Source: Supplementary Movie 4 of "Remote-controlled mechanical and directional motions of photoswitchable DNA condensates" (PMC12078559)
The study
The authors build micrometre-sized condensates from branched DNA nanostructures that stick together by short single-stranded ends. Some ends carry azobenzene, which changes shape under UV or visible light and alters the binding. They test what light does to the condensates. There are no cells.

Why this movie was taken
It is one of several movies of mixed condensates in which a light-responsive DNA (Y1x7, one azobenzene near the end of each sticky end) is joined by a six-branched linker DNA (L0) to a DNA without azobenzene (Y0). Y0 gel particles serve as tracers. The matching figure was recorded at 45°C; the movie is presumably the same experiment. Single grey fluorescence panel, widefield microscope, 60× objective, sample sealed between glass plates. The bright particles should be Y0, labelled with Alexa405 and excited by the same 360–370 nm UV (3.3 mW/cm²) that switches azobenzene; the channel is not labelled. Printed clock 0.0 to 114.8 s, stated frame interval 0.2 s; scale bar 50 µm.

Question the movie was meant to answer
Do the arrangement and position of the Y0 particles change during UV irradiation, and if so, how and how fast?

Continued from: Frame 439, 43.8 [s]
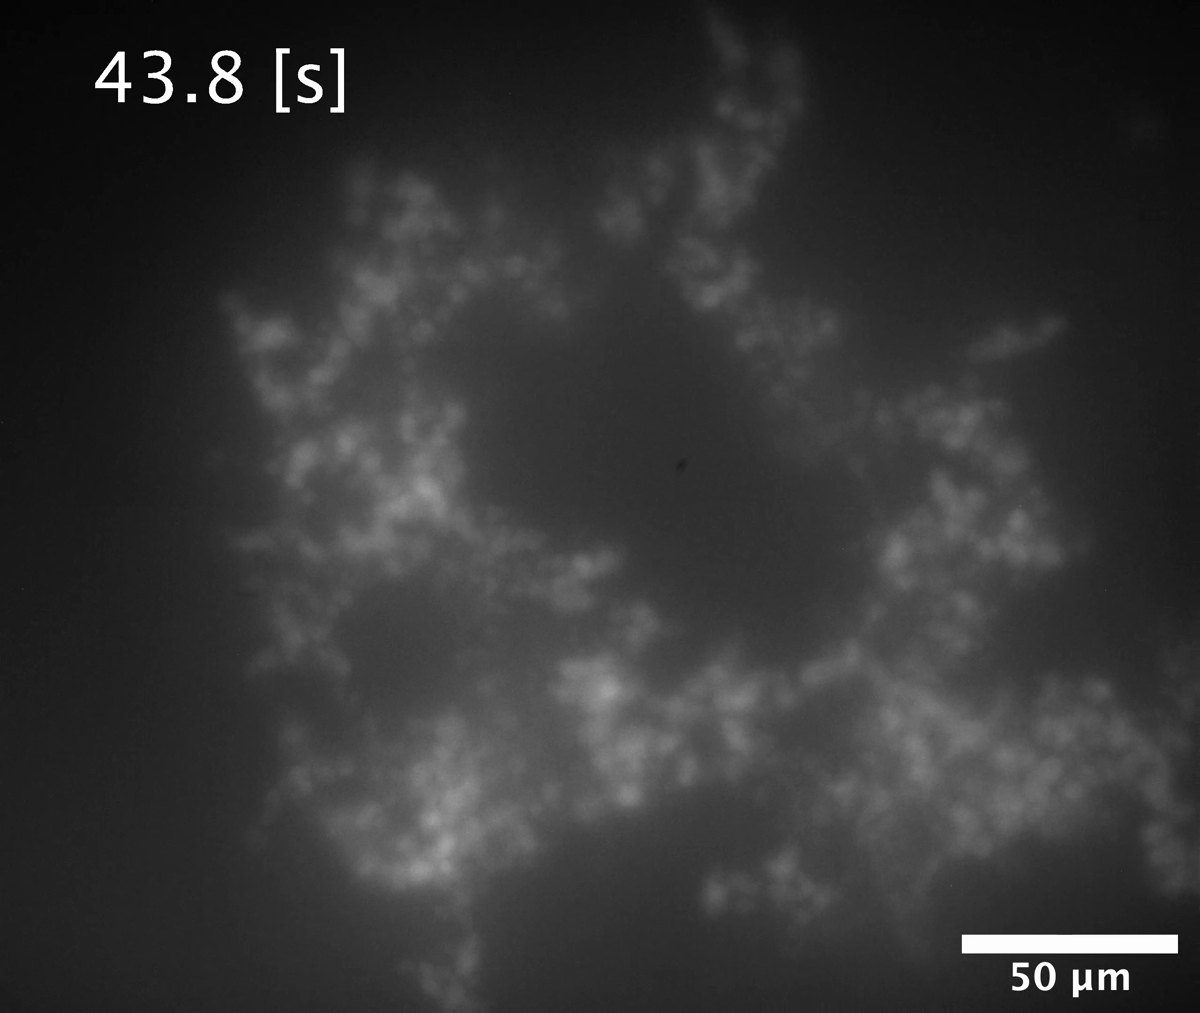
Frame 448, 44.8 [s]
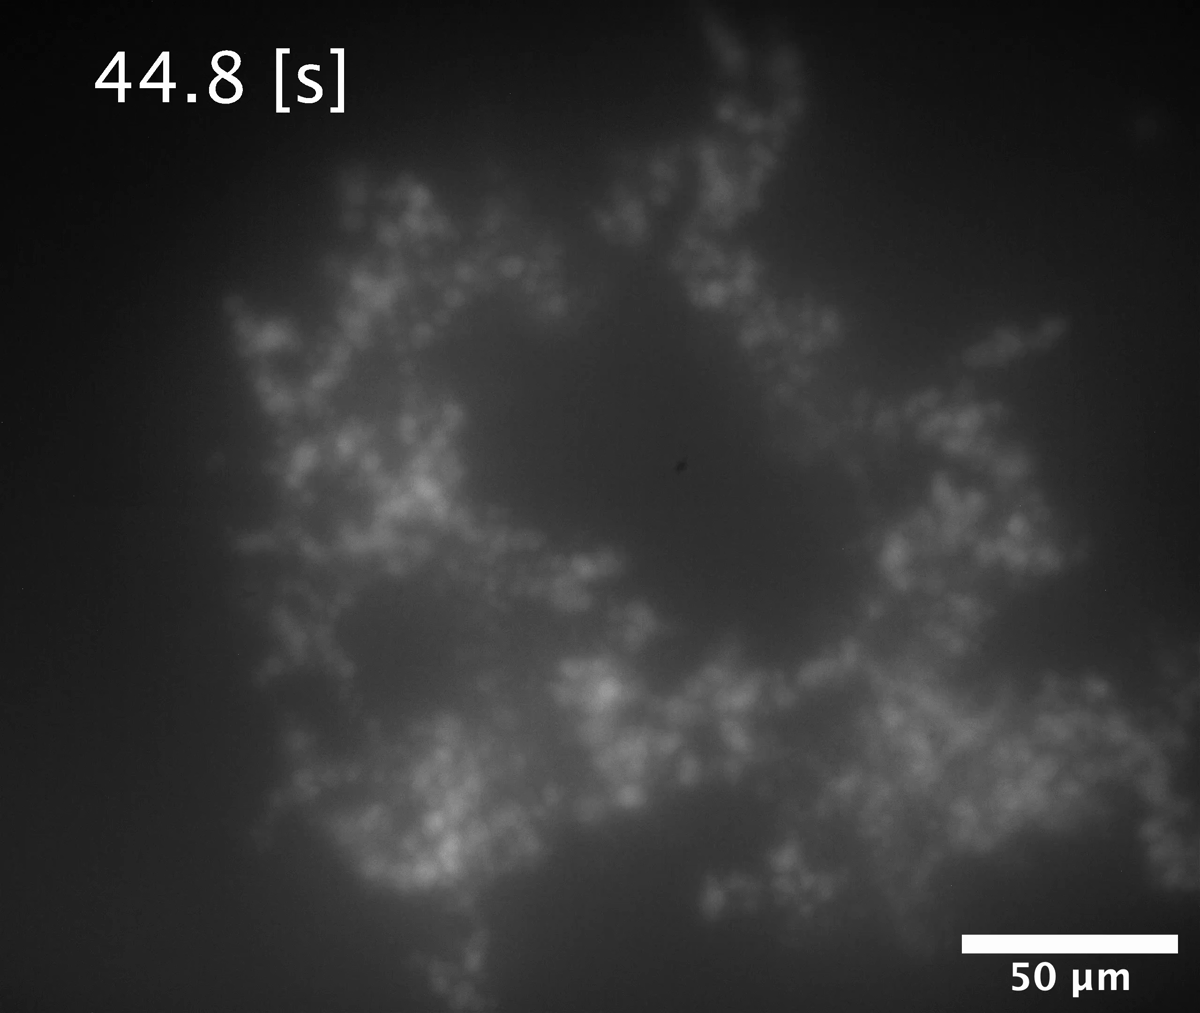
The contraction simply continues over this second, with the Y1x7 matrix presumably still fluid and no new break or bridge in the Y0 network. The top-left Y0 clump shifts another 1–2 µm outward, away from the other top arm, which itself edges about 1 µm the opposite way, so their divergence persists at roughly the earlier pace. The thin Y0 tail hanging below the lower-left clump moves inward by about 2 µm, while the dense interior and the right mass stay almost still. This again fits free ends moving faster than anchored Y0.

Y0 fluorescence dips across the whole field, background included, and recovers within the second with the particles in place, which points to illumination or video encoding rather than Y0 melting and re-forming. The spur beside the central gap resolves a little better into grains, probably through a small change in focus, and gives no sign of fusion.

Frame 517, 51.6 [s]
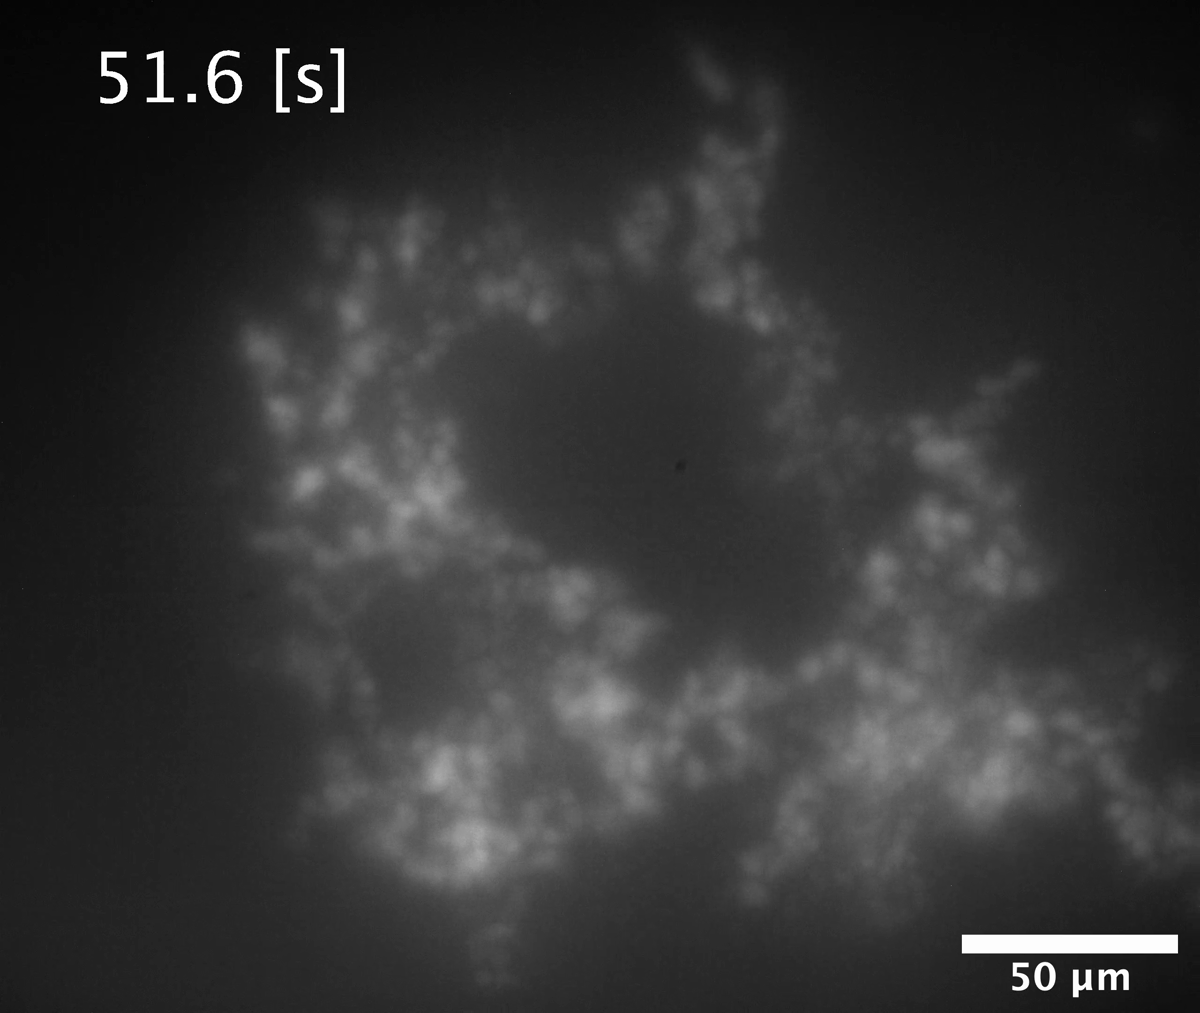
The network keeps shortening, and dense clumps now draw together as well as free ends, so the UV-softened Y1x7 matrix presumably still transmits tension. The right mass descends about 5–10 µm toward the dense Y0 below it; the neck between them shortens and fills in, whereas earlier it was stretching. Its outer arm swings inward about 10–12 µm, near 1.5 µm/s. Below, the small cluster that hung almost separate is drawn inward and joins the lower-right mass. The tail beneath the lower-left clump withdraws about 12 µm. Typical Y0 speed picks up slightly, from about 0.7 to 0.9 µm/s, still well below the 1.5 µm/s of the first 13 s, so the matrix has evidently not rehardened after 50 s of UV.

Top and left arms move inward more modestly. Faint Y0 now spans the space where the top band had parted, so that link is re-forming or was merely out of focus before. The central gap narrows slightly, mainly from the right, but persists. Blurring in the lower-right mass probably reflects particles overlapping in depth; grains elsewhere stay distinct, without clear Y0 fusion.

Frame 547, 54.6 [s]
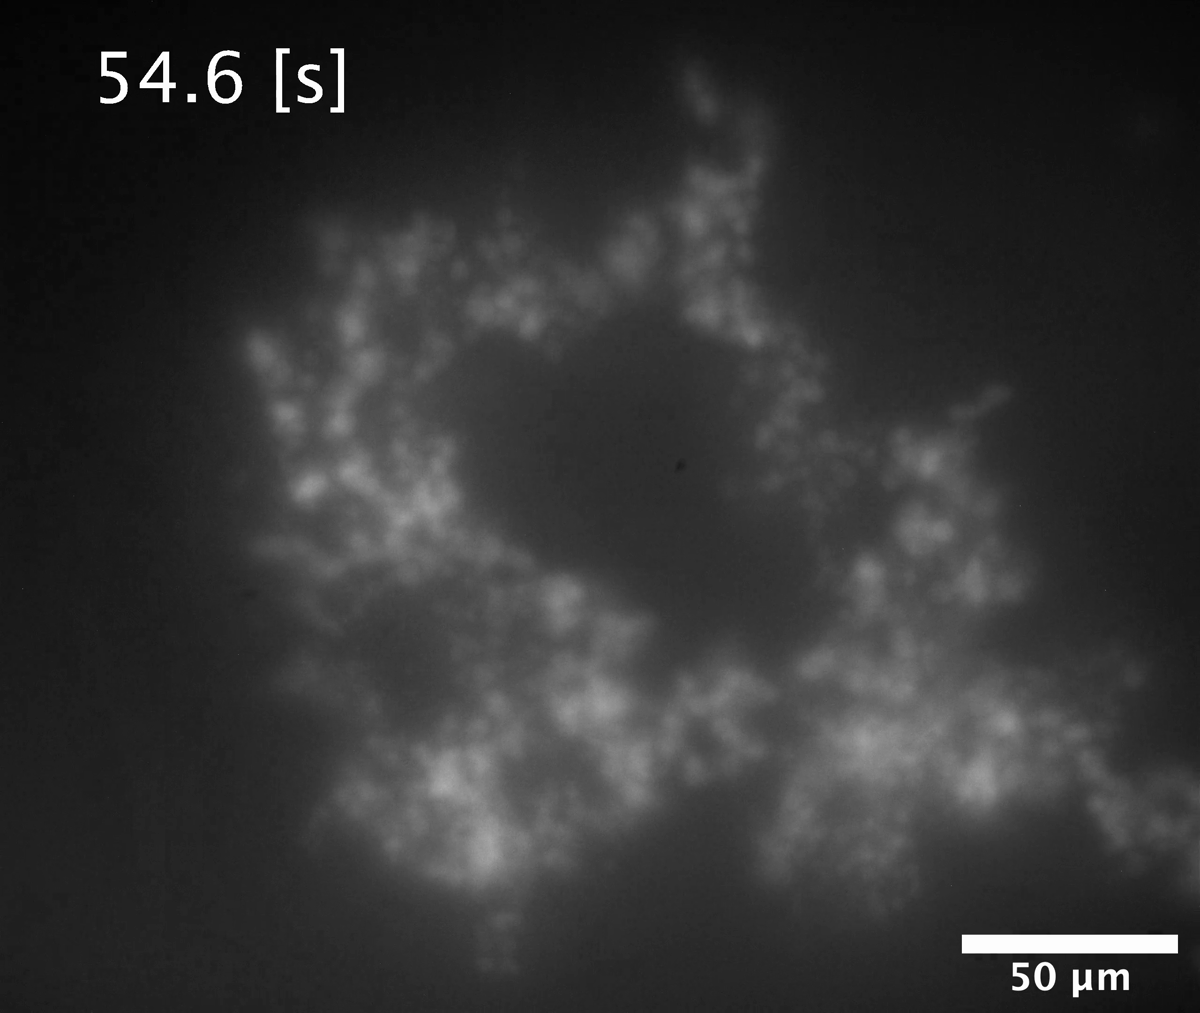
The network keeps contracting, but now lopsidedly: its right and top parts move inward while the left mass and the lower clump stay almost still. This fits the UV-softened Y1x7 matrix still pulling looser parts toward dense Y0, with the lower clump moving least (0–2 µm) and the left mass only about 1–3 µm. The bright Y0 clusters of the right mass shift about 4–5 µm toward the central gap (roughly 1.5 µm/s). The thin arm tip above them retracts about 9 µm, near 3 µm/s, so free ends again outpace dense Y0. The top arms settle 4–7 µm inward, and the tip below the right mass withdraws about 7 µm.

The central gap therefore narrows from its right and top sides but persists. Faint Y0 still bridges the former breach and shifts inward with the right mass, which suggests a real connection. The link across the top band also persists, supporting re-formation. At the lower-left gap, the outer Y0 strand grows fainter, probably through defocus. Y0 grains still show no clear fusion.

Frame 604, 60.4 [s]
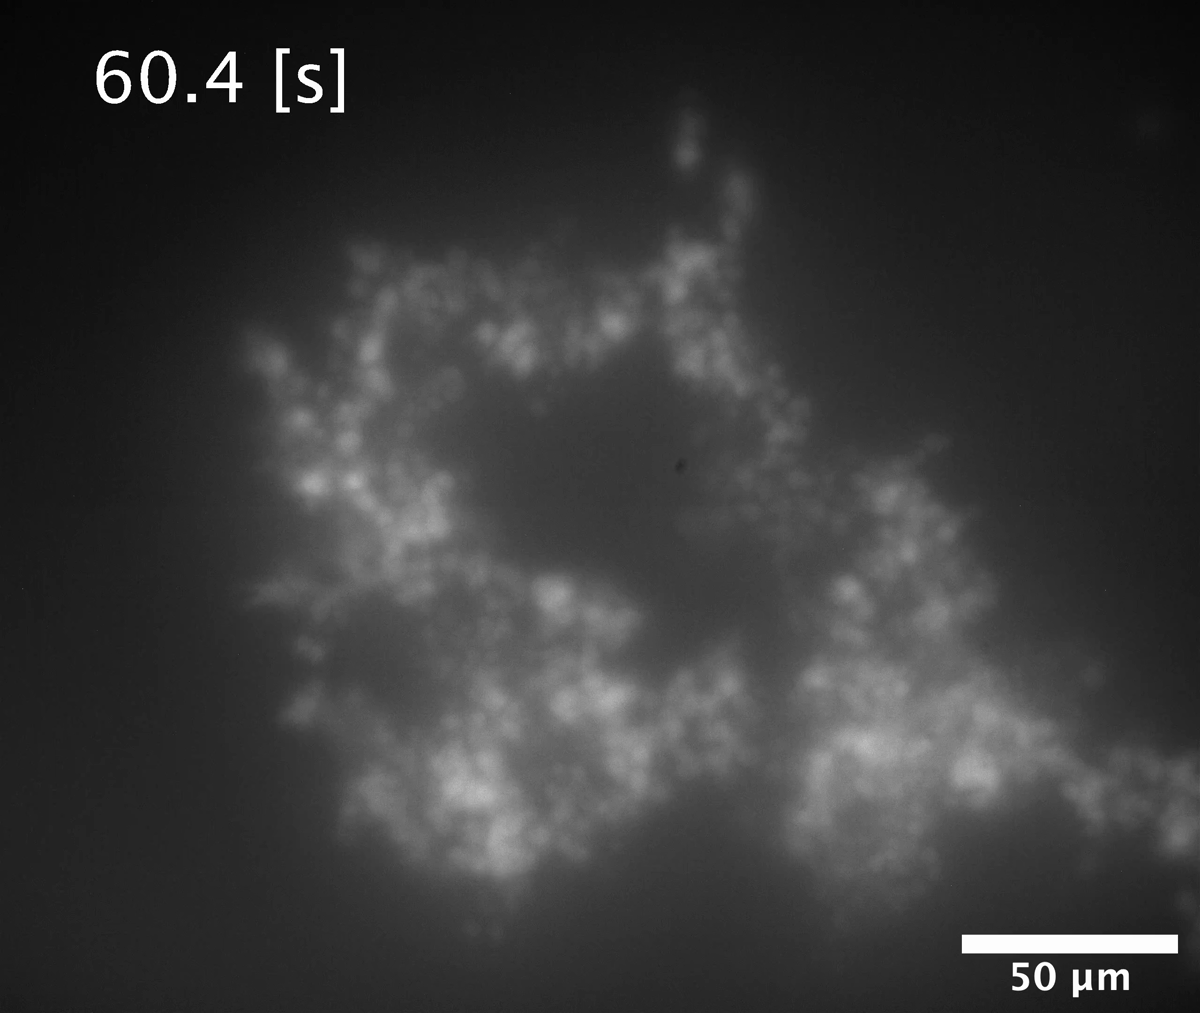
The contraction stays lopsided, with the UV-softened Y1x7 matrix presumably still drawing the top and right Y0 toward slow-moving Y0 on the left and, slowest of all, the lower clump. The top arm and band descend about 9–16 µm and the upper right mass moves inward about 10–13 µm, roughly 2–3 µm/s. Its thin tip retracts about 18 µm, above 3 µm/s, so free ends still lead. The central gap shrinks mainly from above and the right, and its faint Y0 bridge moves with it, supporting a real link.

Along its lower side the opposite happens. The lower Y0 clump and the lower-right mass, nearly touching before, back away from each other and leave a dim cleft about 10 µm wide, as if each were rounding toward its own centre.

The two Y0 tips above the top arm look isolated, yet descend with it at about 2–2.5 µm/s, so unlabelled matrix or out-of-focus Y0 probably still connects them. The outer strand beside the lower-left gap brightens again, supporting defocus rather than Y0 loss. Grains remain distinct, without clear fusion.

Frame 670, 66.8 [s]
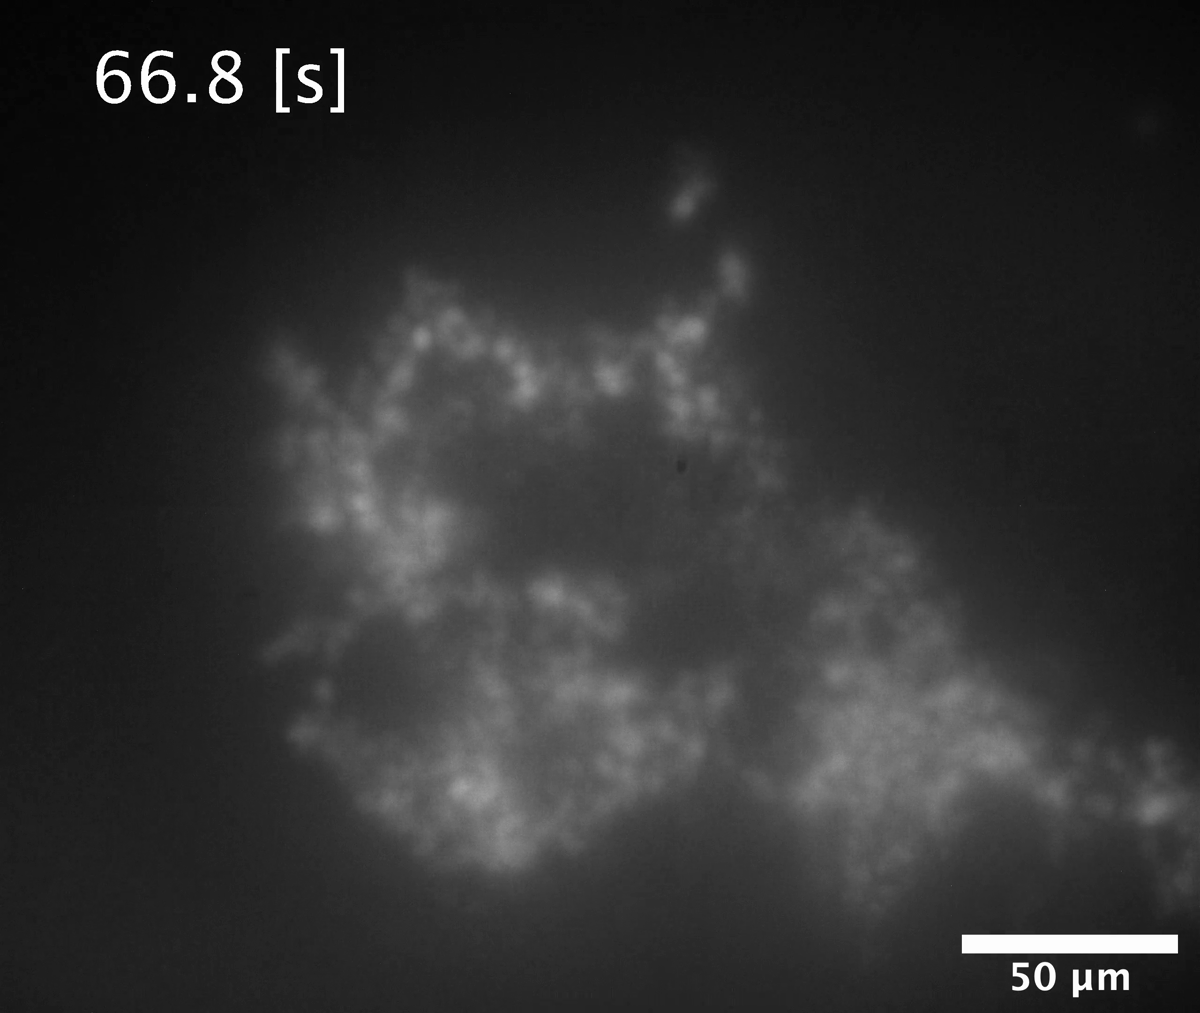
The contraction now includes the left side as well, so the UV-softened Y1x7 matrix probably still transmits tension across most of the network. The top band descends about 13–18 µm, at 2–2.7 µm/s, and its upper-left corner folds inward by about 14 µm. Y0 on the left, nearly still before, shifts about 6–12 µm down and inward. The upper right mass comes in about 13 µm. Y0 along the lower edge of the central gap hardly moves, so the gap flattens from above and the lower clump now looks like the fixed centre.

The right mass settles and bulges outward below by several µm, while a few faint Y0 particles reach across the outer end of the cleft, suggesting a new bridge. The cleft stays open further in, so the two clumps are not simply rounding up separately, as I suggested earlier.

The two top tips keep descending, but the nearer one is faster and their spacing grows from about 14 to 19 µm, so any link between them is loose. The right mass and faint bridge dim and blur, probably through depth, leaving Y0 fusion unresolved there.

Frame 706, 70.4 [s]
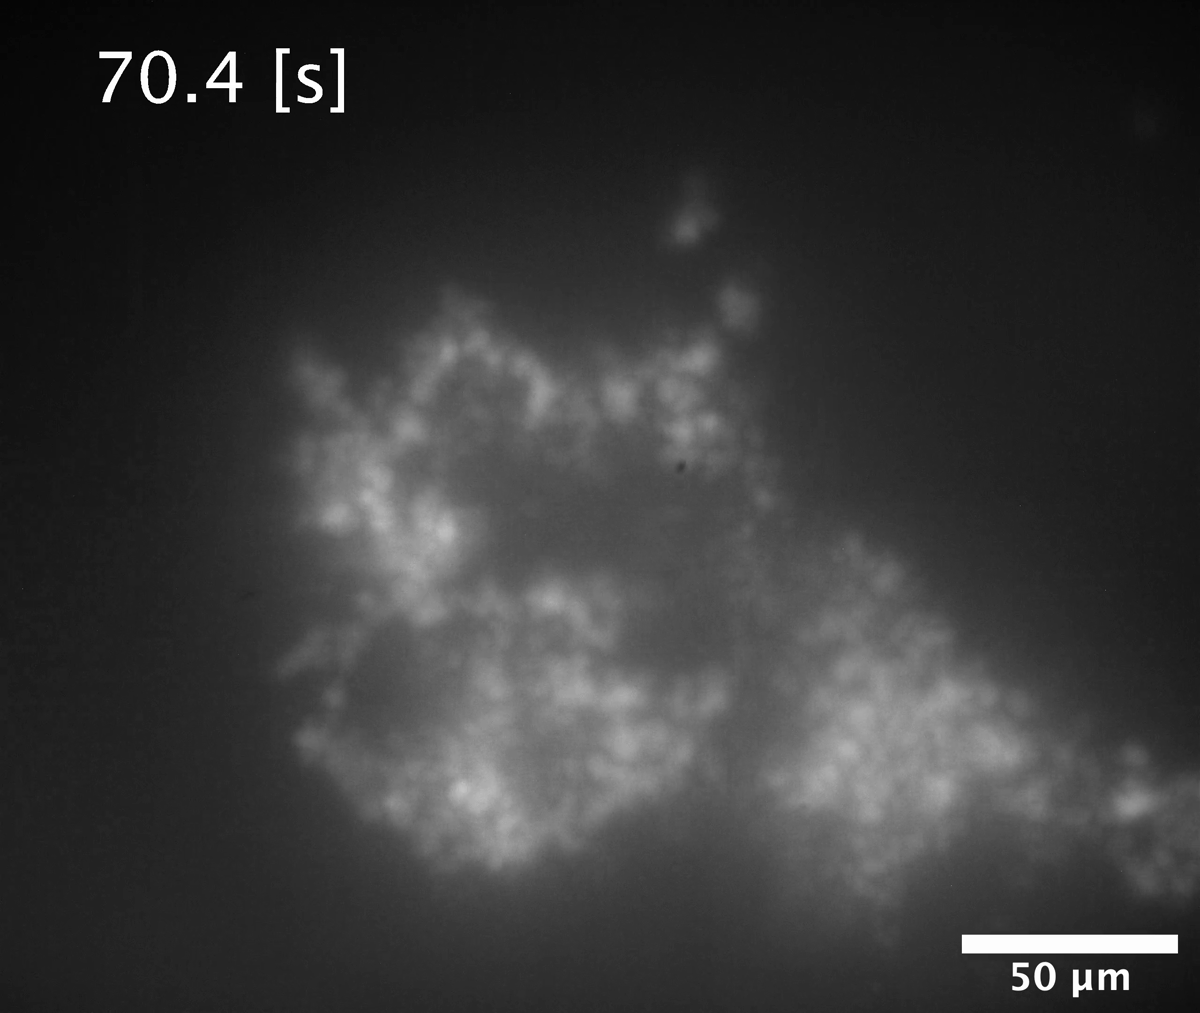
The network keeps closing on the nearly stationary lower clump, so the UV-softened Y1x7 matrix is presumably still yielding after 70 s. The upper-left corner of the top band travels about 9 µm inward (roughly 2.5 µm/s), the top arm descends about 7 µm, and the left mass follows by only about 3 µm, so loose Y0 still leads dense Y0. The left spur now edges into the central gap, reversing its earlier withdrawal, so its local retraction has given way to the wider convergence. The gap shrinks from above and the left.

The beaded Y0 strand between the top arm and right mass descends with them, supporting a real link. The tail trailing from the right mass shortens by about 5 µm, bringing more Y0 into view.

The cleft between the lower clump and right mass looks clear again as the latter's near edge recedes about 5 µm, so the bridge I suggested there was transient or out of focus. The right mass resolves better into grains, arguing against wholesale Y0 fusion.

